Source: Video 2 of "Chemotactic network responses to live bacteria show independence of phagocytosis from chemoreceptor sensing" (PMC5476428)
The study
The authors use a multi-well live-imaging system (Essen IncuCyte) to measure how growing, single-celled Dictyostelium amoebae respond to pure chemicals and to live bacteria, and test how chemical sensing relates to phagocytosis.

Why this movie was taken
It is part of the basic description of the migration assay; a companion movie uses buffer alone. About 1,000 to 3,000 growth-phase cells (no mutation is mentioned for this movie; presumably wild type) are placed in an upper chamber, on a membrane with evenly spaced 8 µm pores. The lower chamber holds 500 nM folate, which diffuses up through the pores. The membrane is imaged with a 10x objective at 22°C. Red marks cells scored by the software as being on the underside of the membrane. The regularly spaced bright spots are the pores (white in the paper's legend), here ringed in blue; the legend does not explain the blue. One panel, 2.76 x 1.92 mm; scale bar 600 µm; printed clock from 0:00 to 1:30 (h:min).

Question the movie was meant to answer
Does the number of cells on the underside of the membrane change over time with folate below, and if so, how?

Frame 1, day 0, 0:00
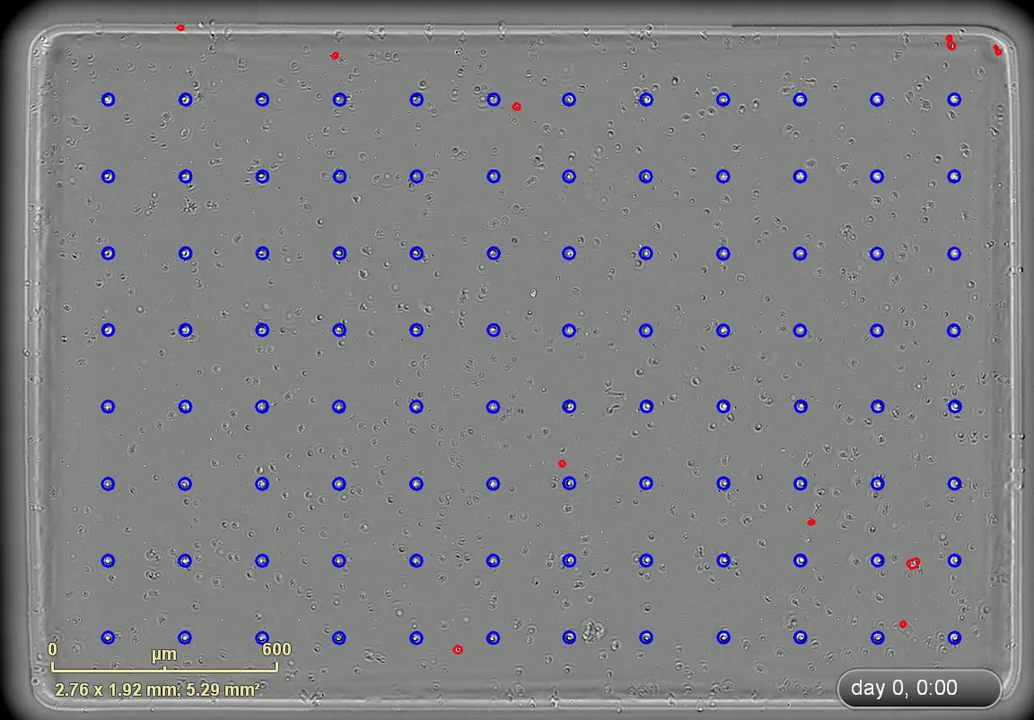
Growing Dictyostelium amoebae hunt bacteria partly by smelling folate, which bacteria release. In other work, folate binds the G-protein-coupled receptor fAR1, which probably couples to a heterotrimeric G protein containing Gα4 (PMC5969738). Downstream Ras activity biases actin assembly, with PI3K at most an accessory branch in folate chemotaxis (PMC4021067), so the cell pushes pseudopods up the gradient while myosin II retracts the rear. Here folate diffusing up from below should make each pore a small local source. Cells can also degrade folate with secreted and surface deaminase, which may help keep the gradient steep. To be scored, an amoeba must find a pore, squeeze its soft body through an 8 µm opening and crawl out on the underside, so the count combines sensing, motility and deformation. Random wandering could also deliver cells, which is why the buffer-alone companion matters.

At 0:00 the population has barely crossed, if at all. Hundreds of amoebae, many roundish and haloed as expected for cells out of focus on the upper face, lie scattered across the membrane with no obvious gathering around pores. Only ten objects are scored as underneath. Several sit at the chamber wall or far from any pore, so some are probably misclassified cells or debris, making this a baseline rather than a response.

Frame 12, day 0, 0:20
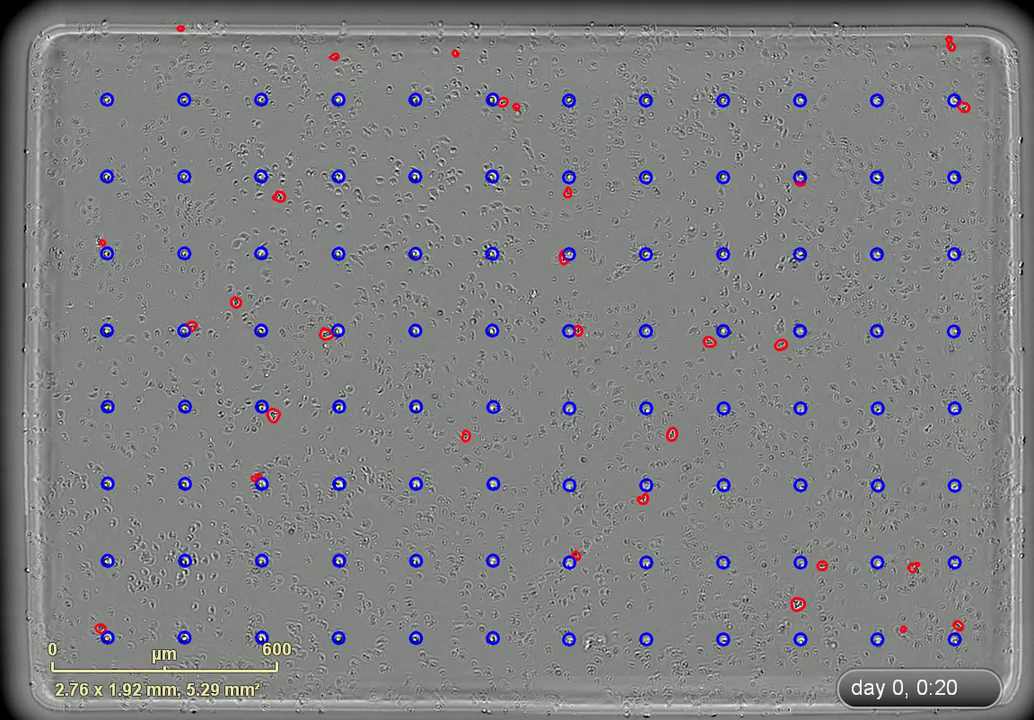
The first amoebae are now crossing: 30 objects are scored on the underside, up from ten, and almost all of the rise came after 0:10, when only 12 were scored. Most of the new ones lie beside a pore or within a few cell lengths of one, as expected for cells that have just squeezed through. Six objects from 0:00 have hardly moved, which supports the earlier suspicion that they are debris or misclassified cells, so the real gain is roughly two dozen.

Many more cells also now lie on the upper face, at roughly double the density. Twenty minutes is far too short for division, which takes many hours, so they have probably settled out of suspension and attached. Settling supplies candidates but is not enough to make them cross: in the companion buffer well the upper face fills at about the same pace, yet only two objects are scored at 0:20. With pores about 205 µm apart and vegetative amoebae crawling about 5 to 7 µm per minute in other work (PMC12143694), 20 minutes is enough for nearby cells to arrive. No clear gathering around pores is visible above, so the path they take to a pore remains unseen.

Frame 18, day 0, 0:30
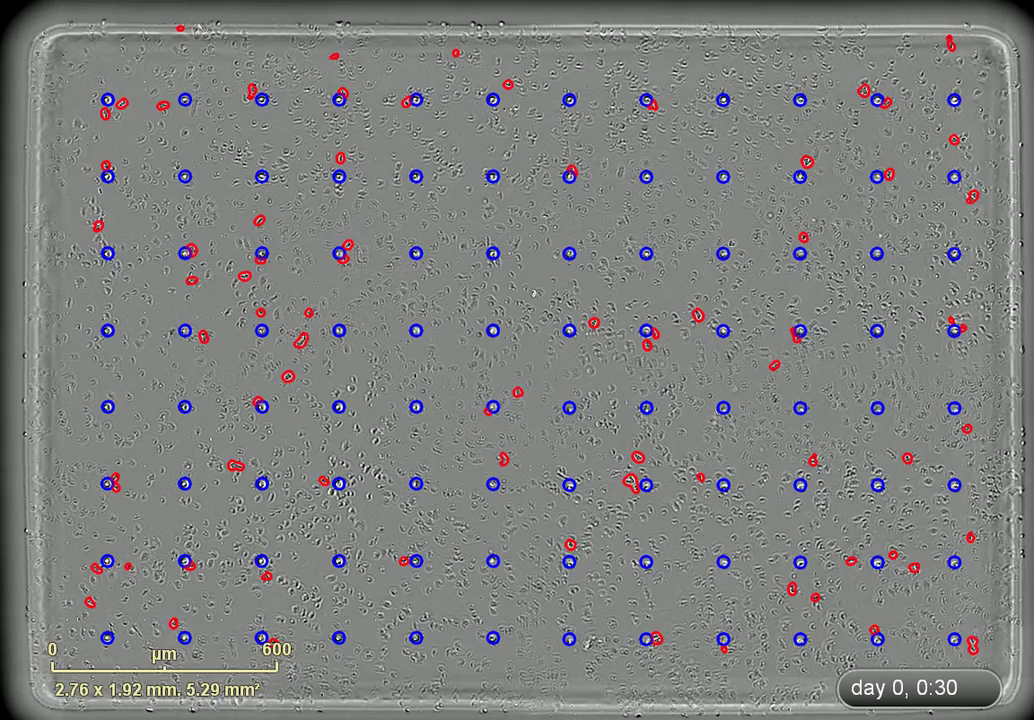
Crossing has sped up: 75 objects are now scored on the underside against 30 ten minutes ago, a net gain of 45, compared with 20 over the previous twenty minutes. Well over half touch or closely flank a pore, and about six pores have two or more beside them, as expected if amoebae emerge one after another. About five objects, mostly near the wall, still have not moved, so debris hardly affects the rise.

The upper-face population has grown much less than the underside count, so settling alone cannot explain the jump. Upper-face cells also shift position more between images than they did at first, as expected of attached cells regaining motility. Neither change is sufficient: in the companion buffer well cells settle and become mobile to a similar degree, yet none is scored underneath at 0:30. Crossing therefore depends on folate below, probably because folate has now spread up through the pores and biases cells toward them.

Some scored cells lie midway between pores, suggesting that emerged amoebae wander off, probably because folate below is nearly uniform. Cells above still show no clear ring around pores, so any steering must act close to the pore or pass cells through quickly.

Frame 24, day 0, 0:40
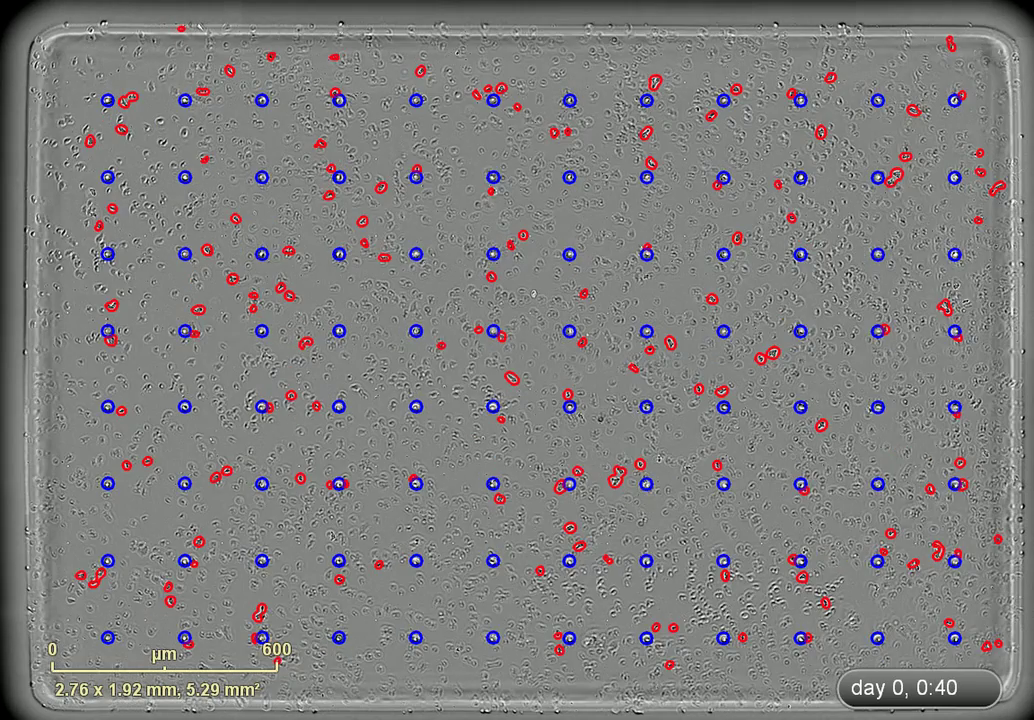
Amoebae are still crossing faster: 141 objects are now scored underneath, nearly double the 75 at 0:30, a net gain of 66 in ten minutes compared with 45 in the previous ten. Some paired or lobed outlines may hold two touching cells, so this may be a slight undercount, while only about four objects near the wall have stayed put.

Emerged cells are also spreading out. Slightly over half lay within 55 µm of a pore at 0:30, against just over 40% now, so most of the gain is between pores. Reaching the midpoint takes about 100 µm of crawling, feasible for cells that emerged in the last 10 to 20 minutes. Only about one in twenty of the scored cells lies within about a cell length of a position scored at 0:30, so the emerged population is fully mobile. Most of these cells look darker and sharper than their neighbours above, which argues against wholesale misclassification.

The upper population shows no clear depletion or gathering at pores, so supply is not yet limiting. Sustained acceleration fits folate attraction. Recovering motility alone does not explain it, since the companion buffer well, similarly crowded above, has only four scored objects at this time.

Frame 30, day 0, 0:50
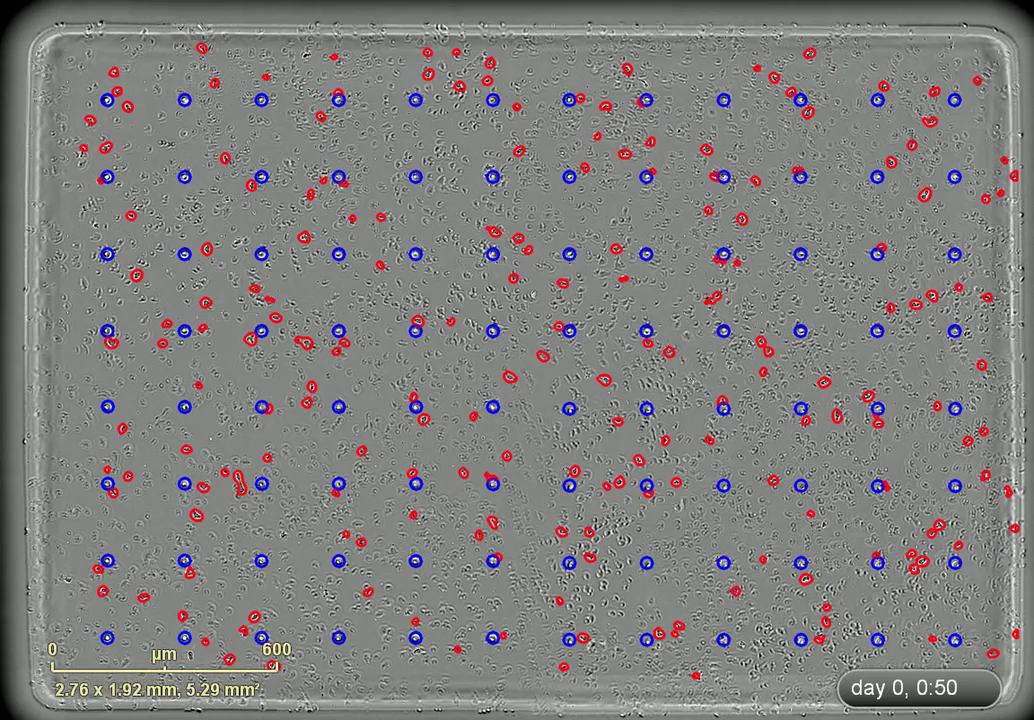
Amoebae keep crossing, but crossing no longer accelerates: 188 objects are scored against 141, a gain of 47 in ten minutes compared with 66 before. About five newly scored objects lie along the chamber wall and may be misclassified, so the real gain may be slightly smaller.

Nearly 60 cells lie within 55 µm of a pore, much as at 0:40, while those farther out rise from about 80 to 130. Arrivals and departures around the pores thus seem nearly balanced, as expected if emerged cells crawl away. About 30% are now near pores, against the 21% or so of an even spread, so the crowding left by fresh emergence is fading and the lower face shows little holding by pores.

The upper population remains dense without rings around pores, so depletion is unlikely to limit crossing. Cells above changed position about as much in this interval as in the last, so loss of motility there is not the brake either. The folate gradient may be weakening through diffusion and deaminase, but this is not measured here. The companion buffer well still has only five scored objects, so even this slower flow depends on folate below.

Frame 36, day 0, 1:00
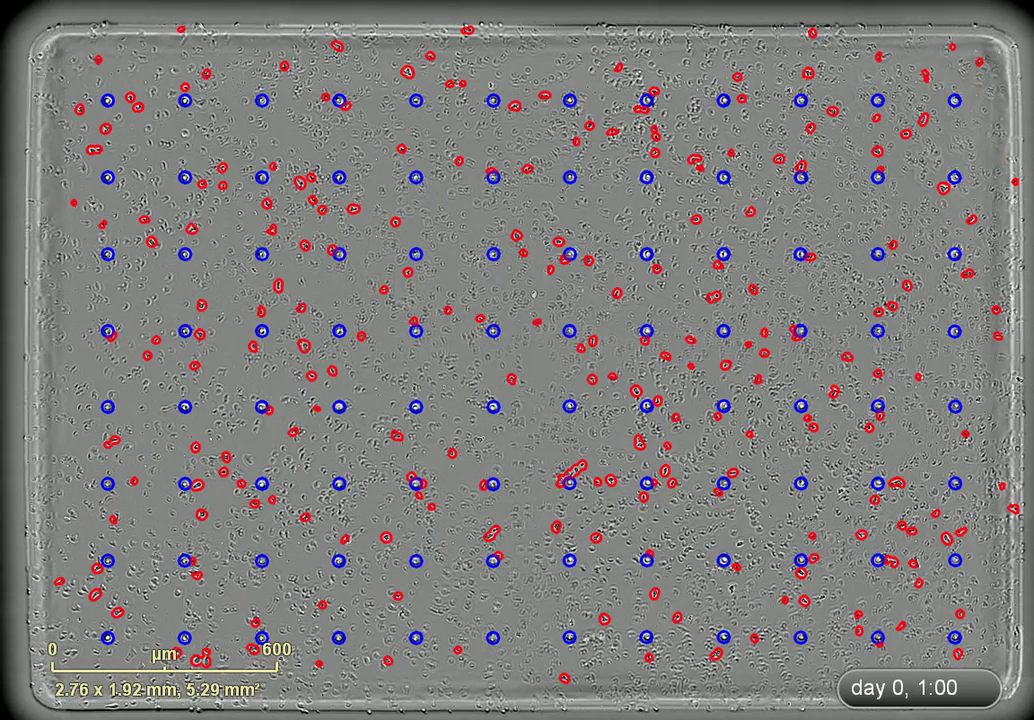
The net flow of amoebae to the underside is slowing again, which strengthens the tentative slowdown reported at 0:50. There are 224 scored objects against 188, a gain of 36, after 47 and 66 in the previous two intervals. Emerged cells are still motile, since nearly every scored position has changed, so stalled crawling is an unlikely cause.

Nearly 70 cells lie within 55 µm of a pore, where an even spread would put fewer than 50. That excess of about 20, probably freshly emerged cells, is smaller than the 30 or so at 0:40 but no smaller than at 0:50, so emergence may be continuing at a similar pace while losses grow. Some cells below may crawl back up through pores or detach, which net counts cannot reveal. Lobed outlines, including a long one beside one pore, probably merge touching cells and hide a few more.

The upper layer remains dense without rings around pores, so supply is not exhausted. A weakening folate gradient would fit, but remains a guess.

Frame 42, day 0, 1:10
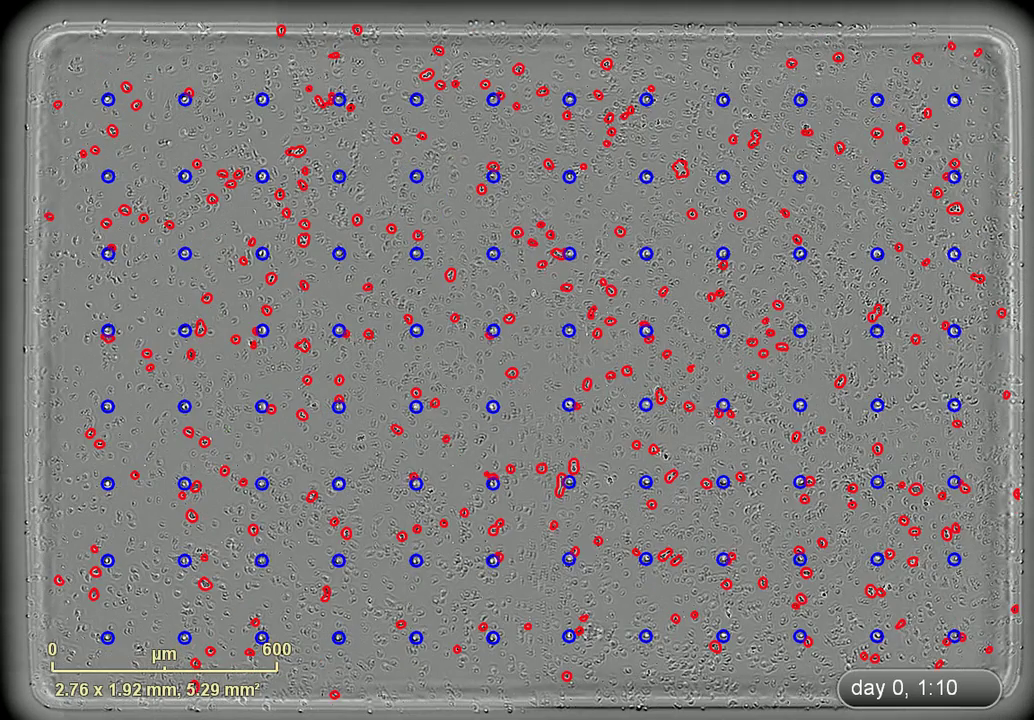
Emerged amoebae have begun to slow down on the underside. Away from the pores, about one scored cell in seven now lies within about a cell length of a position scored ten minutes ago, against about one in seventeen at 1:00 and only about one in fifty expected by chance. Most cells still move on. Cells on the upper face show no matching slowdown, so this is not a general loss of motility. Probably cells surrounded by nearly uniform folate adapt and lose the stimulus that drove them, though this is a guess.

The population below continues to grow, but the net rise is easing: 247 scored objects against 224, a gain of 23 after 36. Nearly 75 cells lie within 55 µm of a pore, where an even spread would place just over 50. This excess matches that at 1:00, so emergence probably continues at a similar pace, with departures or return trips through pores possibly offsetting more of it.

The long outline beside one pore has given way to separate shapes, which supports the idea that touching cells were merged, and a new star-shaped outline between pores probably holds several cells. The upper layer remains populous without rings around pores, so exhausted supply still cannot explain the slowing.

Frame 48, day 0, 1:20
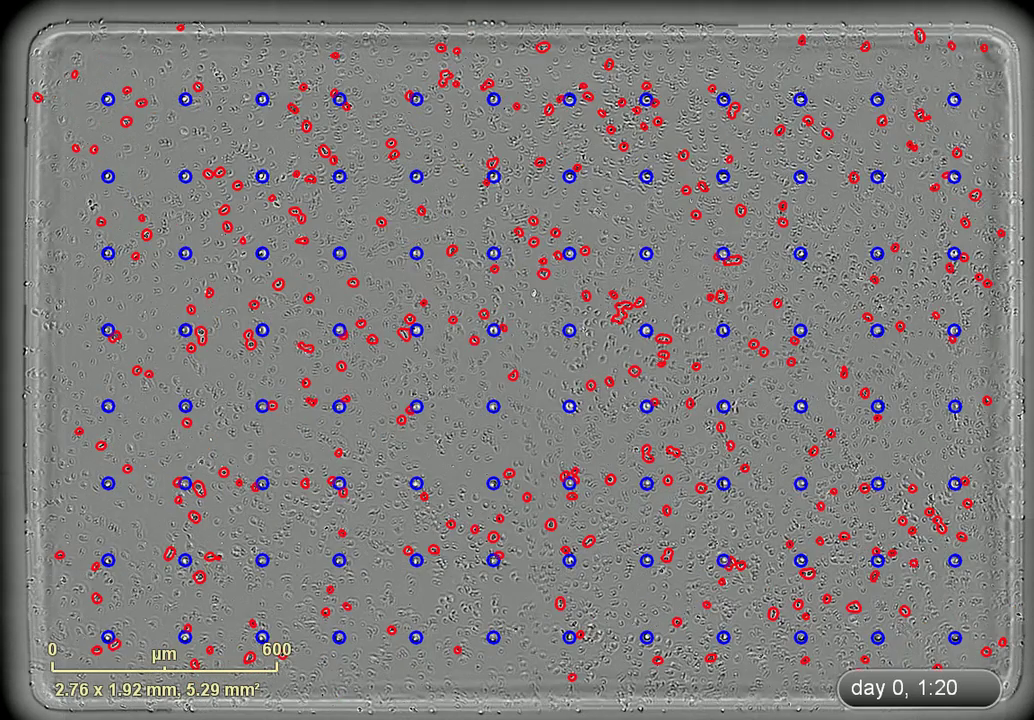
The lower-face population may be nearing a plateau, with arrivals increasingly offset by losses. There are 256 scored objects against 247, and a gain that small is within scoring error. Emergence has probably not stopped: nearly 75 cells lie within 55 µm of a pore where an even spread would put fewer than 55, an excess similar to that at 1:10. Some emerged cells may be crawling back up through pores, though no such return can be followed at this interval.

Emerged cells are slowing further. Away from the pores, more than one in five now lies within about a cell length of a position scored ten minutes earlier, up from one in seven, while cells on the upper face keep moving as before.

Touching cells also hide part of the total. The star-shaped outline seen at 1:10 has given way to several separate cells nearby, while a branched outline has formed elsewhere between pores. These look like passing contacts rather than developmental aggregation, which in other work needs hours of starvation.

The upper layer remains dense without rings around pores, so supply is not exhausted. In the companion buffer well a late trickle has begun, 18 scored objects after four at 1:10, so a few cells do find pores without folate.

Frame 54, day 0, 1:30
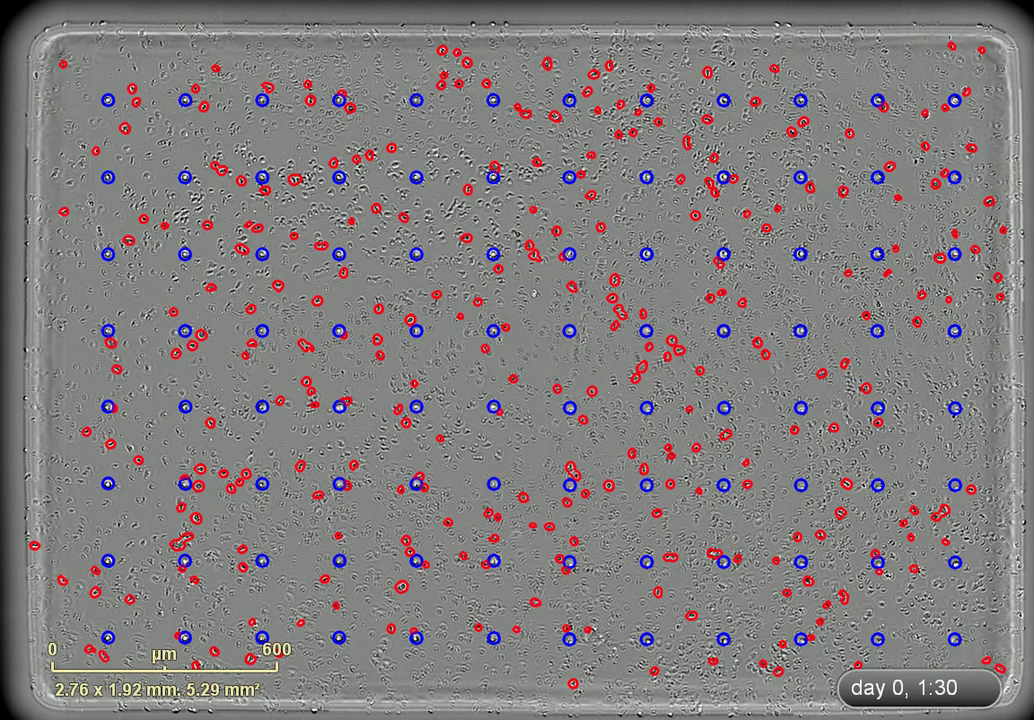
The population underneath is still rising slowly, so the plateau I suggested at 1:20 is not established. There are 274 scored outlines against 256, and a few of these come from touching cells that separated. The branched outline between pores has given way to several distinct cells, which supports passing contact between motile amoebae over aggregation.

Emergence probably continues: just over 80 cells lie within 55 µm of a pore, where an even spread would put nearly 60, an excess like that at 1:20. Most scored cells have moved, but many are sluggish: away from the pores, about one in five is still within a cell length of a position scored ten minutes ago, as at 1:20.

Over 90 minutes the count rose from ten to about 275, fastest between 0:30 and 0:40, then slowed while many cells stayed above, without rings around pores. Return crossings or a gradient weakened by diffusion and deaminase could explain that slowing. The companion buffer well, with a similarly dense upper layer, reaches only 20, so most of the crossing depends on folate below. A faster random walk can also raise crossing, but in other work with this assay it lifts the background to only about 15% (PMC5840232), so directed attraction is the likelier cause.

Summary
Folate diffusing up from below should make each pore a local source. In other work, Dictyostelium amoebae sense folate through fAR1 and its G proteins, probably containing Gα4 (PMC5969738), which bias actin-driven pseudopods up the gradient, while myosin II retracts the rear. To be scored here, a cell must reach an 8 µm pore, squeeze through and crawl onto the underside.

At 0:00 ten objects were scored, some probably debris or misclassified, and only 12 at 0:10. By 0:20 there were 30, while the upper face had roughly doubled in density, probably by settling. Crossing then accelerated, to 75 at 0:30 and 141 at 0:40. Emerged cells kept crawling and spread between the pores. Net gain slowed from 0:50 (188) through 1:20 (256), reaching about 275 at 1:30. From 1:10, many emerged cells also moved less between images. The upper layer stayed dense throughout, so running out of cells does not explain the slowing of the net gain. Return crossings, cells detaching below or a weakening gradient might.

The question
Yes: with folate below, the number of cells scored on the underside rises throughout. It starts at ten at 0:00, barely changes to 0:10, rises fastest between 0:30 and 0:40 (66 in ten minutes), then more slowly to about 275 at 1:30, with no established plateau. The 0:00, 0:30, 0:50, 1:10 and 1:30 frames show this clearly, although touching cells are sometimes merged into one outline. The movie therefore answers clearly whether and how the number changes. The companion buffer movie shows how much depends on folate: its upper face fills similarly, yet it has none scored at 0:30, at most five until 1:10, and 20 at 1:30. Settling and random motility thus account for only a small part of the rise. One well of each kind is compared, and the comparison does not by itself separate steering from faster wandering, though in other work with this assay faster wandering gives a background of only about 15% (PMC5840232).

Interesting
First, amoebae on the upper face form no visible rings around pores, even while crossing is fastest, and look no different in this respect from cells over buffer. Steering may act only at short range, or arriving cells may pass through quickly. I am fairly sure of the absence and unsure of the cause. Tracking upper-face cells every few seconds, with folate, buffer or fAR1-null cells, would test for directional bias.

Second, emerged cells disperse until they are only modestly enriched near pores (about 1.4 times an even spread at 1:30), and later they slow down: away from pores, about one in five stays within a cell length over ten minutes by 1:20, against about one in seventeen before 1:00, while cells above keep moving. Nearly uniform folate below could leave them wandering, then adapted and sluggish. The dispersal and slowing are fairly certain, the reason a guess. Tracks of turning and speed on the underside, with folate in both chambers as a control, would help.

Third, net crossing slows while the upper layer stays dense, and the crowding of scored cells near pores hardly falls after 0:50, which hints at continued emergence offset by losses. The slowing is fairly certain; its cause is open. Sparsely labelled cells imaged through both faces would reveal returns or detachment, while refreshing folate, or using deaminase-deficient cells if available, would test gradient decay.

